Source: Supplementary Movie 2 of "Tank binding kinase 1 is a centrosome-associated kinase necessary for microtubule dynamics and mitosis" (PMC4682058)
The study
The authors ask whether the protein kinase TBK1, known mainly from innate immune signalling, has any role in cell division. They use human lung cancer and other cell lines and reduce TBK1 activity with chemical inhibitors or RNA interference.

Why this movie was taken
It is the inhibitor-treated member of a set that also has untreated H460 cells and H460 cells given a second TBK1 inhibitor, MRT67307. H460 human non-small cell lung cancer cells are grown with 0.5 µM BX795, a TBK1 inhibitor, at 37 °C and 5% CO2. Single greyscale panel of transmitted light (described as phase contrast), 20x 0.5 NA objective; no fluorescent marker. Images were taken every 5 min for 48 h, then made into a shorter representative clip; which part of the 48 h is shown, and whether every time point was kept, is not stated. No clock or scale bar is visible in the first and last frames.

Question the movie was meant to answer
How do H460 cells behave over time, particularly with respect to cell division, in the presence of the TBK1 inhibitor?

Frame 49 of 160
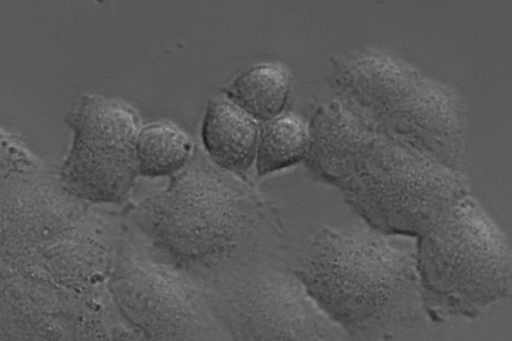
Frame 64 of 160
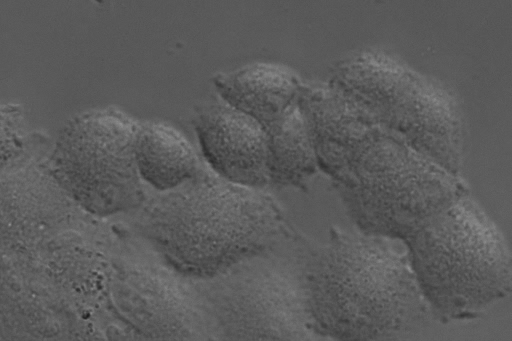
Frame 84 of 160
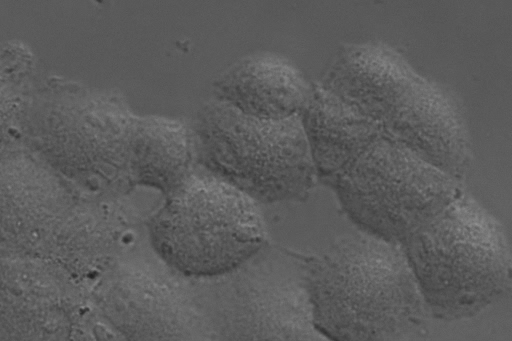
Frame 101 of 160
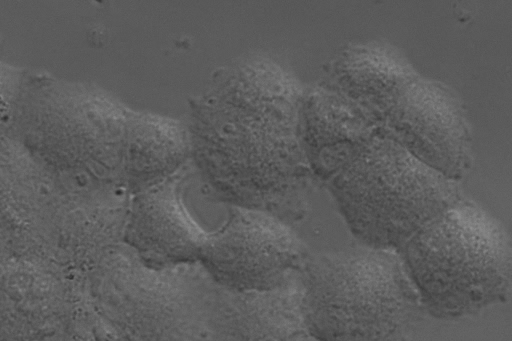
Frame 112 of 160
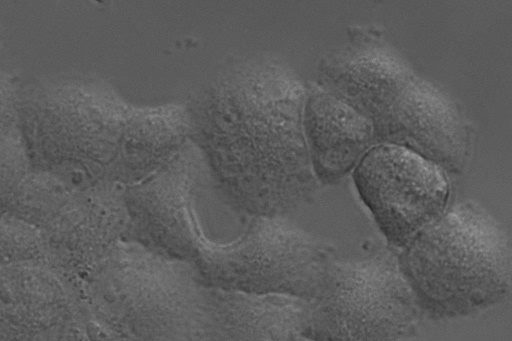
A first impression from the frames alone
Sister borders vanish abruptly, hours after furrowing, in two separate steps. Seen: the cleft between the lower two daughters is sharp at frame 69 and the pair is one body by the next frames. The upper daughter keeps a border until frame 99, which is faint at 100 and gone at 101. The two losses come about 2.5 and 5 h after furrowing if no time points were dropped. The products had already flattened. Established: a furrow without abscission can regress late. Inference: hours of stability followed by loss within one or two intervals looks like sudden failure of a bridge or its anchor, not slow relaxation of a ring. Before the last loss the upper daughter sits as a small dome against the larger body, so overlap, engulfment of a sister (entosis) or true membrane fusion are alternatives. Other multipolar cells here lose furrows within 5-50 min, so two mechanisms may operate.

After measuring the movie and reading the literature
One cell's three daughters rejoin hours later
In one cancer cell treated with the TBK1 inhibitor BX795, the three daughters of a three-way division appear to rejoin one at a time, about 2.5 and 5 hours later, each border disappearing within about 5 to 15 minutes.

The tests that would prove cytoplasmic rejoining (membrane and midbody markers, z-stacks, dye exchange) cannot be run on this label-free clip. What can be shown is loss of the visible borders, in one cell.

In this BX795 clip a large H460 cell rounds, divides three ways at frames 39-42, and its daughters spread side by side. The border between the two lower daughters is a clear line at frame 69 and gone at frame 70; its ridge contrast drops from 11 to the background value of 4, and the brightness step across it vanishes. The upper daughter keeps its border until frame 99, half of the step is left at frame 100, and almost nothing by 101-102. If every 5-minute image was kept, the losses fall about 2.5 and 5 hours after furrowing. Focus and frame-to-frame change are ordinary at both moments. The neighbouring non-sister border stays visible by eye, though its automatic measure dips in some of the same frames.

The best reading is late regression of incomplete cytokinesis. Two domes become one smooth surface as each border goes, and at the second loss the upper daughter's texture moves towards the larger body; at the first loss this measure showed nothing. No sliding edge or round inner cell was seen. True fusion after severing remains possible.

The wider inferences are weaker. Only 1 of 2 tripolar cells loses borders after hours. The other holds a sharp border for 7-8 frames and then loses it within 1-4 frames, so two mechanisms are not needed. A four-lobed cell ends as three bodies still separate 3.5-4 hours later. Rapid coalescence does not identify a bridge or anchor as the failed part.

At least three untreated sister pairs stay apart for about 4-5 hours. The cells followed in the other two treated clips do not furrow. A drug effect is plausible but untested.

The paper says TBK1 inhibition blocks progress beyond metaphase and yields multinucleate cells; the passages read and Figs 2-4 do not show stepwise rejoining. This cell furrowed before coming back together. The behaviour is known: in asbestos-treated cells one published division makes three cells, merges two, and then fails completely 1.5 hours into cytokinesis. TBK1 loss is separately linked to multinucleate cells and multipolar cytokinesis. This is a clean new example of a known failure.

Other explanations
1. Abscission completed, then true sister-sister membrane fusion: about 10%. For: hours of sharp separation; PMC4891019 describes daughters that seemed resolved and then fused. Against: regression needs no second event, and both losses are between sisters. Label-free images cannot separate it from an open bridge.
2. Overlap, flattening, or one sister sliding under another with membranes intact: about 7%. For: all cells flatten and lose contrast; the upper daughter is a dome; in the first tripolar cell a border fades to background in the ridge measure while still visible by eye, so loss of contrast alone does not prove loss of membrane. Against: abrupt change without a preceding fade, simultaneous loss of two-dome relief, permanence for 60-90 frames, no sliding edge seen.
3. Entosis: about 2%. Against: no round inner cell or vacuole halo at frames 101-160; texture moves into the body instead.
4. Focus change, splice or display effect: about 1%. Against: stable focus measure and ordinary change elsewhere.

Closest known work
Nearest: PMC4891019 (opened): asbestos-treated RPE-1 and lung cancer LC-HK2 cells; about 20% of mitoses regress 4-16 h into cytokinesis, with examples at 3 h and 7 h. Fig. 3E legend: one telophase makes 3 cells, 2 fuse first, and 1.5 h into cytokinesis it fails to one multinucleated cell. Same: three-way division, stepwise rejoining, hours of delay. Left as new: only the setting (BX795, H460), the longer interval between steps (about 2.5 h), and the measured sharpness of each loss.
PMC3071733 (opened): lung cancer cells; tripolar telophase daughters merge in pairs while others stay joined by midbodies. Differs: 2-3 h observation, early merging.
PMC10702366 (opened): TBK1 or NAP1 loss gives binucleated and multinucleated cells and multipolar cytokinesis. Same pathway; passages read are fixed-cell counts without timed regression.
PMC6721694 and PMC5192180 (abstracts only): multipolar division of polyploid cells; abscission-checkpoint failure giving a binucleate outcome.

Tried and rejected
Dropped or duplicated frames and defocus: no sign, but one omitted frame is not excluded. Optical flow at the first loss: no consistent signal, so it does not support coalescence there. Ridge measure for the first tripolar cell's third daughter: 7-8 by frame 56 while the border is still visible by eye; insensitive, no time of loss claimed. Ridge for the non-sister border: dips to background at 67-70 and 101, so it fails as a numerical control. Pooled ridge null (95th percentile 11.3, maximum 13.4; windows may include true borders) overlaps weak values for both borders, so the claim rests on the shading step, kymograph and images. Nuclear counting in the merged body: outlines too faint. The two-daughter division at frame 86 has no border that can be timed.

